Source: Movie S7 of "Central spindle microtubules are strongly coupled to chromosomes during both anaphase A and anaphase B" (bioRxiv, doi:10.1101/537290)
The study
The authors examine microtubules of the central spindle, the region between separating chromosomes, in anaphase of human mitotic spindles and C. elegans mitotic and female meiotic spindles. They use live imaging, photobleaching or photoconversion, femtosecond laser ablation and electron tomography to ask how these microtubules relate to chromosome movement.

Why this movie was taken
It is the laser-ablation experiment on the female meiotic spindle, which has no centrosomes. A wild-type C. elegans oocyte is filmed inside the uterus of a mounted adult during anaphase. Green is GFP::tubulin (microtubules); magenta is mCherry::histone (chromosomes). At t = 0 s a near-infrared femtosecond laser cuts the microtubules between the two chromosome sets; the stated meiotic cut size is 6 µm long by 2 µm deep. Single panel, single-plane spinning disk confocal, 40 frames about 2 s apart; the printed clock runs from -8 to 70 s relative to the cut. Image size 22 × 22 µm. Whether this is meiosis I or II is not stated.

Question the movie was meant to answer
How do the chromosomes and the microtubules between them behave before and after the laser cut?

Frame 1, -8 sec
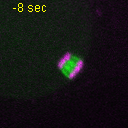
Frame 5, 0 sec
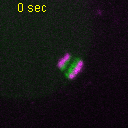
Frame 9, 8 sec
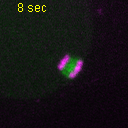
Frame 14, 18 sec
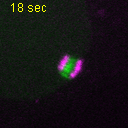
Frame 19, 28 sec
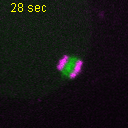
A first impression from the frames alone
The chromosome sets recoil inward after the cut, so some force must draw them together. Frames: spacing falls by about 0.25 µm (2.7 to just under 2.5 µm) in the first 10-12 s after the cut, then stops falling once tubulin again spans the gap. Inference: losing a pusher predicts a stall in a viscous cytoplasm, whereas a reversal needs stored elastic energy or an active inward force. Candidates are tension in microtubules above or below the cut (stated depth 2 µm, array about 3 µm wide), residual chromosome linkages, an elastic matrix around the spindle, or cortex and cytoplasm pressing back. The background predicts no inward load, and a recoil could be used to estimate one. Out-of-plane tilt could produce part of the change.

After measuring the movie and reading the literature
Cut oocyte spindle: chromosomes briefly move closer
In one filmed worm egg, cutting the microtubules between the separating chromosome sets did not just stop them: for ten seconds they came back together by about a quarter of a micrometre, almost entirely because one set moved, and the movie cannot show what moved it.

The test that would settle the cause, distances in 3D after full-depth and partial cuts, cannot be run on these single-plane data. What follows is one cell.

In 1 of 1 meiotic cut movie, separation reverses. Spacing rises at 0.84 um/min, then falls from 2.74 to 2.49 um in ten seconds, rests until about 18 s and grows again at its old rate. Three methods agree, and all five slices across the plates shorten. The first reader's numbers are right.

The description needs correcting. Almost all the motion belongs to the inner set, beside the cut. It moves 0.21 um inward but 0.36 um sideways, while the axis turns about ten degrees; the cortical set moves only 0.07 um inward. The gap is largely refilled by 4 s, so the approach does not end because tubulin bridges it.

Does anything ordinary explain it? Whole-spindle tilt fits badly: tilting a flat spindle makes plates look farther apart in an optical section, and flattening a tilted one should thin plates that instead thicken slightly. A larger outline jump at 46 s, without a cut, barely alters spacing. Still, the egg outline jumps just after the cut and the inner histone signal rises by about a third, then falls, so the inner set changes depth. My preferred reading is that the loosened set slumps or pivots after an incomplete cut and is recaptured. This is inference, and the in-plane version of a hinge failed its test. An inward load is possible; 'some force must draw them together' is not established.

Controls: uncut S4 has no backward step beyond about 0.05 um, and S6, cut outside the chromosomes, separates steadily. Against generality: S5, cut between chromosomes in mitosis, plateaus without reversing, and human S2 is ambiguous.

The paper reports a complete stop, 0.01 +/- 0.01 um/min in six spindles. Its Fig. 6C shows 3 of 3 cut traces dipping slightly, 0.05-0.11 um by eye, none by 0.25 um. S7 seems not to be plotted. Single traces in Figs 3A and 5A also dip.

The nearest paper opened, Laband et al., shows that cutting this structure blocks segregation, with no approach described in the passages read. Elastic backward forces are reported in crane-fly anaphase (abstracts). What remains new is small: a measured ten-second reversal in one oocyte, cause unknown.

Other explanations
1. Inward load (elastic or active) draws the sets together: 27%. For: reversal, not stall; all five slices approach; 3 of 3 Fig. 6C traces dip slightly. Against: sideways motion dominates; authors' mean post-cut speed 0.01 +/- 0.01 um/min, n=6; S5 shows no reversal. The deciding tests (3D distances, full vs partial cuts) cannot be run.
2. Worm/stage motion or focus change acting on the loosened spindle: 15%. For: outline jump at 2 s, inner set changes depth; the cut itself moves the stage in z. Against: a larger outline jump at 46 s (about 0.9 um) without a cut only flattens spacing by about 0.05 um; that is one event, in an uncut-like spindle.
3. Rigid tilt of the whole spindle: 10%. A flat spindle that tilts looks longer in an optical section. A pre-tilted one that flattens (30 -> 10 deg) can give the right shortening, ratio 0.92, but its plates should thin by 0.05 um; they thicken by 0.015-0.035 um. No combination tried fitted (best chi2 30). The model assumes disc size and section thickness, so this is not exclusion.
4. Histone bleaching, clipping or fit error: 3%. Methods agree; in the one bleach-only example in Fig. 6D the chromosome marker keeps moving out at 0.8 um/min.
Other: 5%.

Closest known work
Nearest opened: PMC5684144 (Laband 2017; passages read). Same: GFP-tubulin/mCherry-histone C. elegans oocyte, central spindle cut, segregation blocked within seconds; poles called 'brakes', an opposing load. Differs: UV laser, 10 s intervals, projections; no approach in the passages read, and its curves were not seen. Left as new: only a signed, 10 s reversal in one cell.
PMC8225387 (passages): no chromosome cutting; abstract says meiotic microtubules turn over within seconds, compatible with fast refilling.
PMC10634869 (passages): laser ablation of centrosomes in C. elegans mitosis, different cut.
Abstracts only: PMC8218814, PMC10435969, PMC13340505 (elastic tethers pulling crane-fly chromosome arms backward), PMC13081819 (pulled midzone bundles shorten the mammalian spindle), PMC9018073 (rescue prevents fission-yeast spindle collapse).
Inward collapse of laser-cut fission-yeast spindles is from memory; not found by search. PMC7577052 was unavailable.

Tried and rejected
'dn' and 'slip' columns of the first fit: the second plate's axes were swapped; centre positions are unaffected. In-plane hinge: not supported. Rigid tilt: wrong sign or wrong plate width. Egg drift as direct cause: opposite sideways direction, but the outline estimate is weak. Human tracking: too noisy. S6 values before 18 s and S4 frames 1-3 are misfits. Figure values were read by eye. Not runnable here: 3D distances, sham irradiation, full vs partial cuts.

